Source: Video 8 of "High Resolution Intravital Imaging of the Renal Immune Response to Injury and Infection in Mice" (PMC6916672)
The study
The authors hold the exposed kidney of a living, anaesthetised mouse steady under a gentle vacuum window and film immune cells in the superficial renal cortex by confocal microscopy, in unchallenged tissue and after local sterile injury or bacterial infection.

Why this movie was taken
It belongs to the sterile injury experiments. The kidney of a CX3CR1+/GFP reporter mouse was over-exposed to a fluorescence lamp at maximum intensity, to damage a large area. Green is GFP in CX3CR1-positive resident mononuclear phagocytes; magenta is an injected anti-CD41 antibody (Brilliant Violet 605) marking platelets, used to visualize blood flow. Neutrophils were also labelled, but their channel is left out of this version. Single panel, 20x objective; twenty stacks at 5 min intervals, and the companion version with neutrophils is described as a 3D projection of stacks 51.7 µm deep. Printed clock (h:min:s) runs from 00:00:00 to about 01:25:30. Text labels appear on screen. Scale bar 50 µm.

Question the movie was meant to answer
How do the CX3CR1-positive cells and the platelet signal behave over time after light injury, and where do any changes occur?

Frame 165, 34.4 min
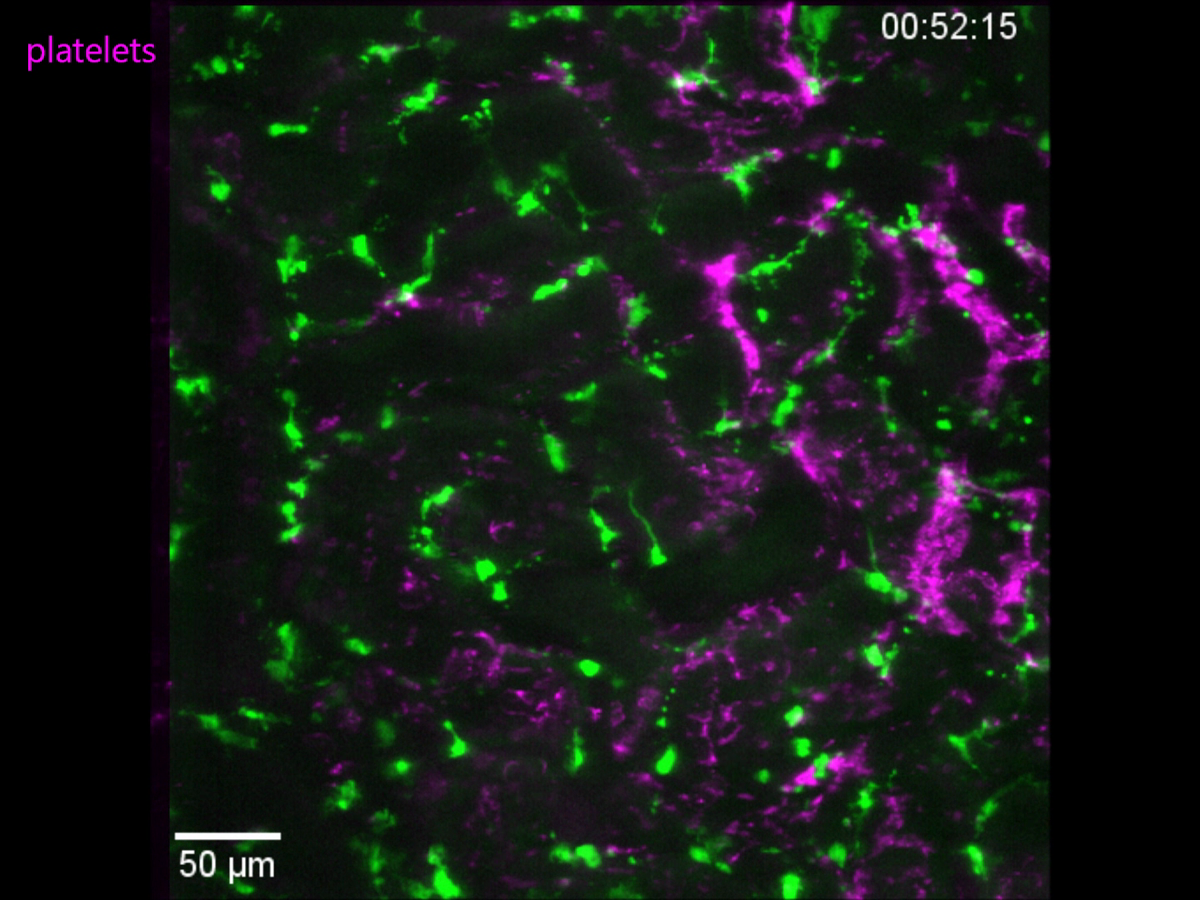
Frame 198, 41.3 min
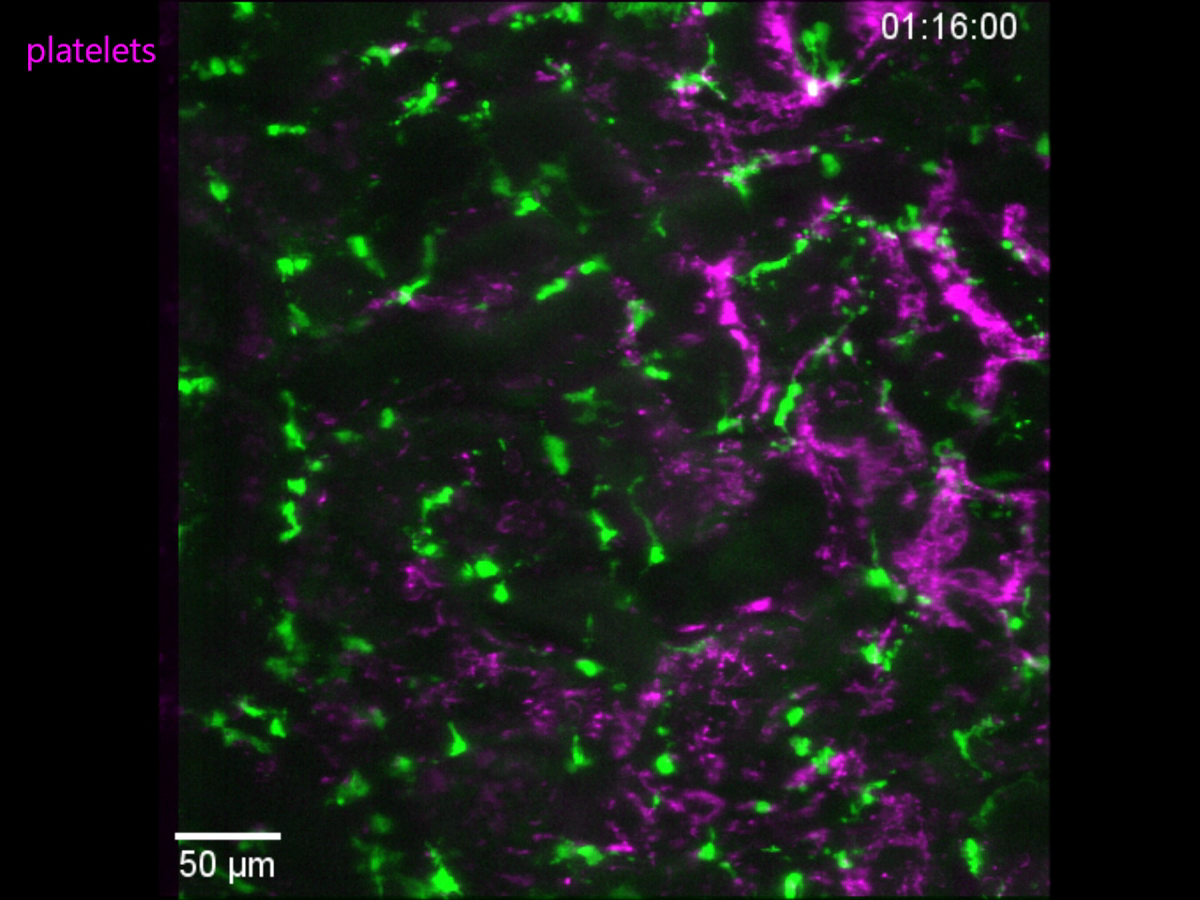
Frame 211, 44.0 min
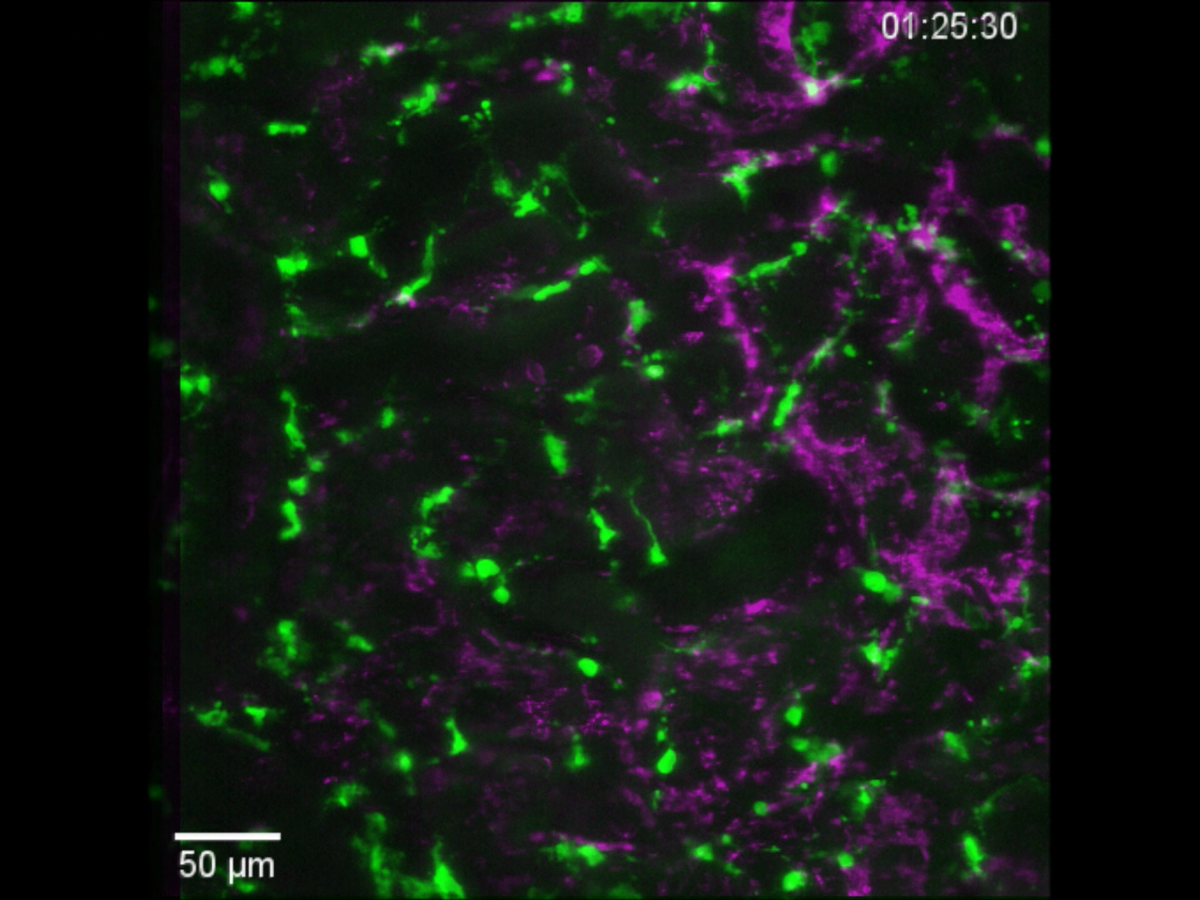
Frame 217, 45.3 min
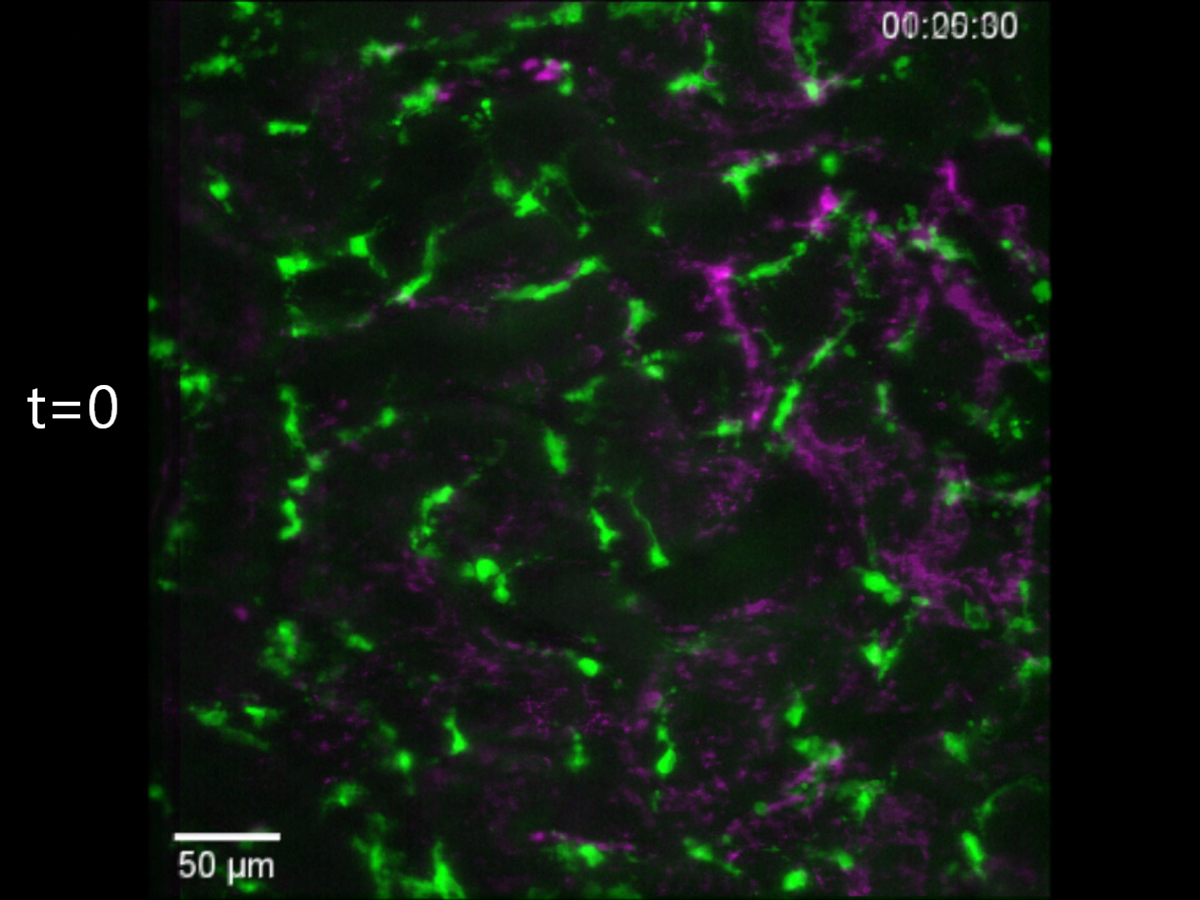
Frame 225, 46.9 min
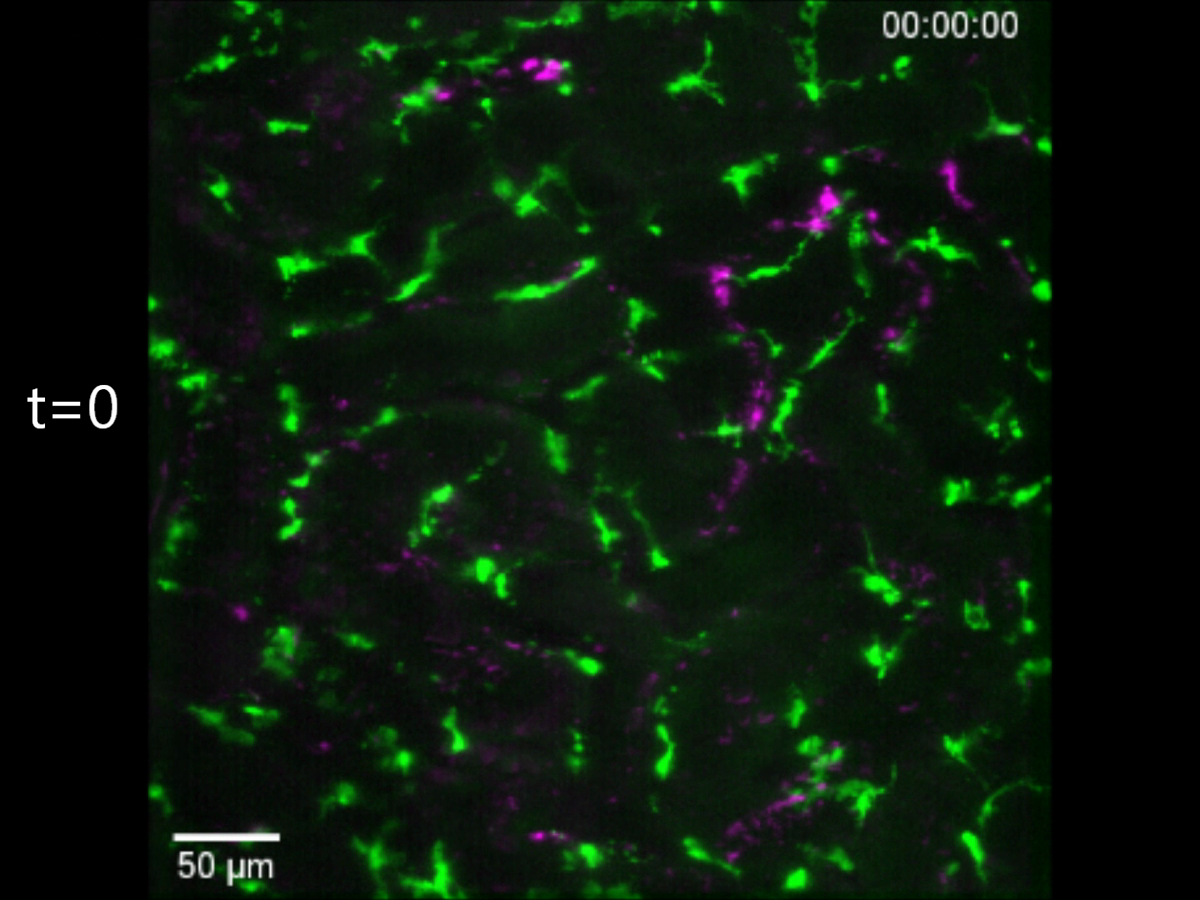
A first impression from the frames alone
Diffuse speckled CD41, distinct from the dense clots, rises where neutrophils gather. This signal forms scattered specks and a mesh instead of solid bands, and keeps increasing when the first clots level off. According to my notes on the companion version, neutrophils cover about half of the lower tissue by 1:16 and cluster at the speckled patch by 1:20:45. Known platelet-neutrophil adhesion could create a second accumulation mode, with platelets arriving on or held by leukocytes instead of captured directly by light-injured endothelium. Co-location does not tell which leads.

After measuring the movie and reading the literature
Late platelet specks cluster with neutrophils in places
In one light-injured mouse kidney, solid platelet clots level off within about 40 minutes while scattered platelet specks keep appearing, mostly beside neutrophils in the two places named (176 of 210 late specks), but elsewhere in the same field specks also rise where there are few neutrophils.

What cannot be answered comes first: this movie cannot say whether neutrophils cause or hold the late platelet deposits. That needs depletion or blockade, a vessel label and single-stain controls. The one internal test of neutrophil dependence went against it as a general rule: of 42 tiles with a late platelet rise, only 22 had neutrophils over more than 15% of their area.

What is seen is real. After light injury, solid platelet bands reach a plateau by 19-38 min. Scattered specks in the lower tissue and beside the dark tubule gain as much after 38 min as before, while the far left stays flat on average. Specks start rising before frame 152, and frames after about 205 are fades and stills.

The companion movie is the same recording with neutrophils, aligned pixel for pixel. In the two places the reader named, 176 of 210 new specks after 43 min appear within 1 um of a neutrophil, against about 101 expected from area, even after a generous leak correction; 15 of 17 late-rising tiles there hold neutrophils. The overlap is strongest with neutrophils in the same frame and weaker one frame away, so there is some direct contact. But it stays 1.37-1.50 times chance with neutrophil positions from other frames, so much of it is a shared location.

Individual events are mixed. Platelet signal jumped in 79 of 165 neutrophil arrivals, far above the 7.9% background, but 86 showed no such jump. When neutrophils left, 59 of 79 tiles kept at least half their platelet signal, against 312 of 348 where they stayed. Early specks in the lower tissue, if anything, precede neutrophils; late ones show little order, and tile timing is evenly split. At the top of the field a similar mesh forms with neutrophils on under 3% of the area, and none of its 6 late-rising tiles holds many neutrophils.

Colour leak is at most a minor part: at equal neutrophil brightness the platelet channel rises with time, and a quarter of isolated neutrophils carry almost none.

The paper prints these images (Fig. 6) and reports platelet accumulation, without linking specks to neutrophils in the passages read. Neutrophil-linked platelet hot spots after light injury are published in inflamed muscle venules, with the same open question. What remains is a renal example, one mouse and one field, of a known association. Shared lodging in injured vessels with some contact is my best reading, about 60%.

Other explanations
1. Neutrophils hold or seed the late platelets (the reader's idea), about 20%. For: same-frame peak in overlap, arrival jumps (79 of 165). Against: tiles rising without neutrophils (20 of 42), the top mesh, no lead: half-rise median difference 0 min; platelets first in 28 tiles, neutrophils first in 33, ties 19.
2. Platelets come first and neutrophils follow, about 10%. For: around early lower-tissue specks neutrophils are at chance three frames before (27 seen, 29 expected) and above it three frames after (69 seen, 53 expected); sites about to receive neutrophils already show a CD41 excess of 4.2 one frame before. Against: late specks show little asymmetry (1.37x before, 1.47x after); other regions vary with small counts.
3. Colour leak from BV421 (Ly6G) into BV605; both are violet-excitable (established) and detection was BP 550-615 or LP 505. About 5% as main cause. Against: per-object CD41 excess/Ly6G has a 25th percentile of 0.005-0.012 and a negative 5th percentile; at equal unsaturated Ly6G (110-140) mean CD41 is 16.3 early, 27.4 late; subtracting 4% or 8% leaves a lower-tissue rise of 5.0 -> 18.1 or 4.2 -> 15.4. For: a floor of about 5-8 in bright neutrophil pixels and a brightness dip (21.0 -> 14.2) when neutrophils leave.
4. Antibody effect: MWReg30 anti-CD41 and RB6-8C5 (Gr-1, not strictly Ly6G) were injected; Fc-mediated binding or uptake of coated platelets by neutrophils is possible (inference). Untested, about 5%.
5. Drift, gain or display change: excluded for frames 91-205.

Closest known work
Nearest: PMC6828708 (passages opened). Photochemical injury in mouse cremaster venules; in LPS-inflamed venules platelet aggregates start at sites of adherent or just-detached neutrophils, neutrophil depletion reverses the acceleration, and the authors cannot tell whether neutrophils create the sites or share them. Same: light injury, two-colour intravital imaging, co-location, same ambiguity. What is left as new: the organ (renal cortex, no LPS) and the late diffuse phase after the first clots level off; no mechanism.
PMC5946029 (passages opened): platelet signal normalised to adherent neutrophils in TNF-inflamed cremaster venules.
PMC12128961 (passages opened): cisplatin kidney injury, neutrophil infiltration did not block nearby microcirculation; the passages opened did not report platelets.
PMC8913794 (passages opened): 405 nm laser injury gives stable platelet thrombi.
PMC10906226 (not opened, abstract opening only): in situ growing neutrophil-platelet aggregates in lung.

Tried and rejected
My first draft said most later deposition is on or beside neutrophils across the field; the tile count (22 of 42) did not support that, so it is narrowed to the lower tissue and patch. The flat signal far from neutrophils in lower tissue (8.0 -> 8.3 after 19 min) is weak evidence, because that area shrinks from 49% to 20%. Tile lead-lag could not order the two cells at 4.75 min. Within-cell fine correlation and Ly6G bins above 170 were dropped: Ly6G is a difference of channels that clip at 255. The dense mask drawn at 38 min selects the peak, so it was redrawn at 19 min. Final stills were not used as a time point (red correlation with Video 7's last still 0.87). Literature searches found no direct renal match.

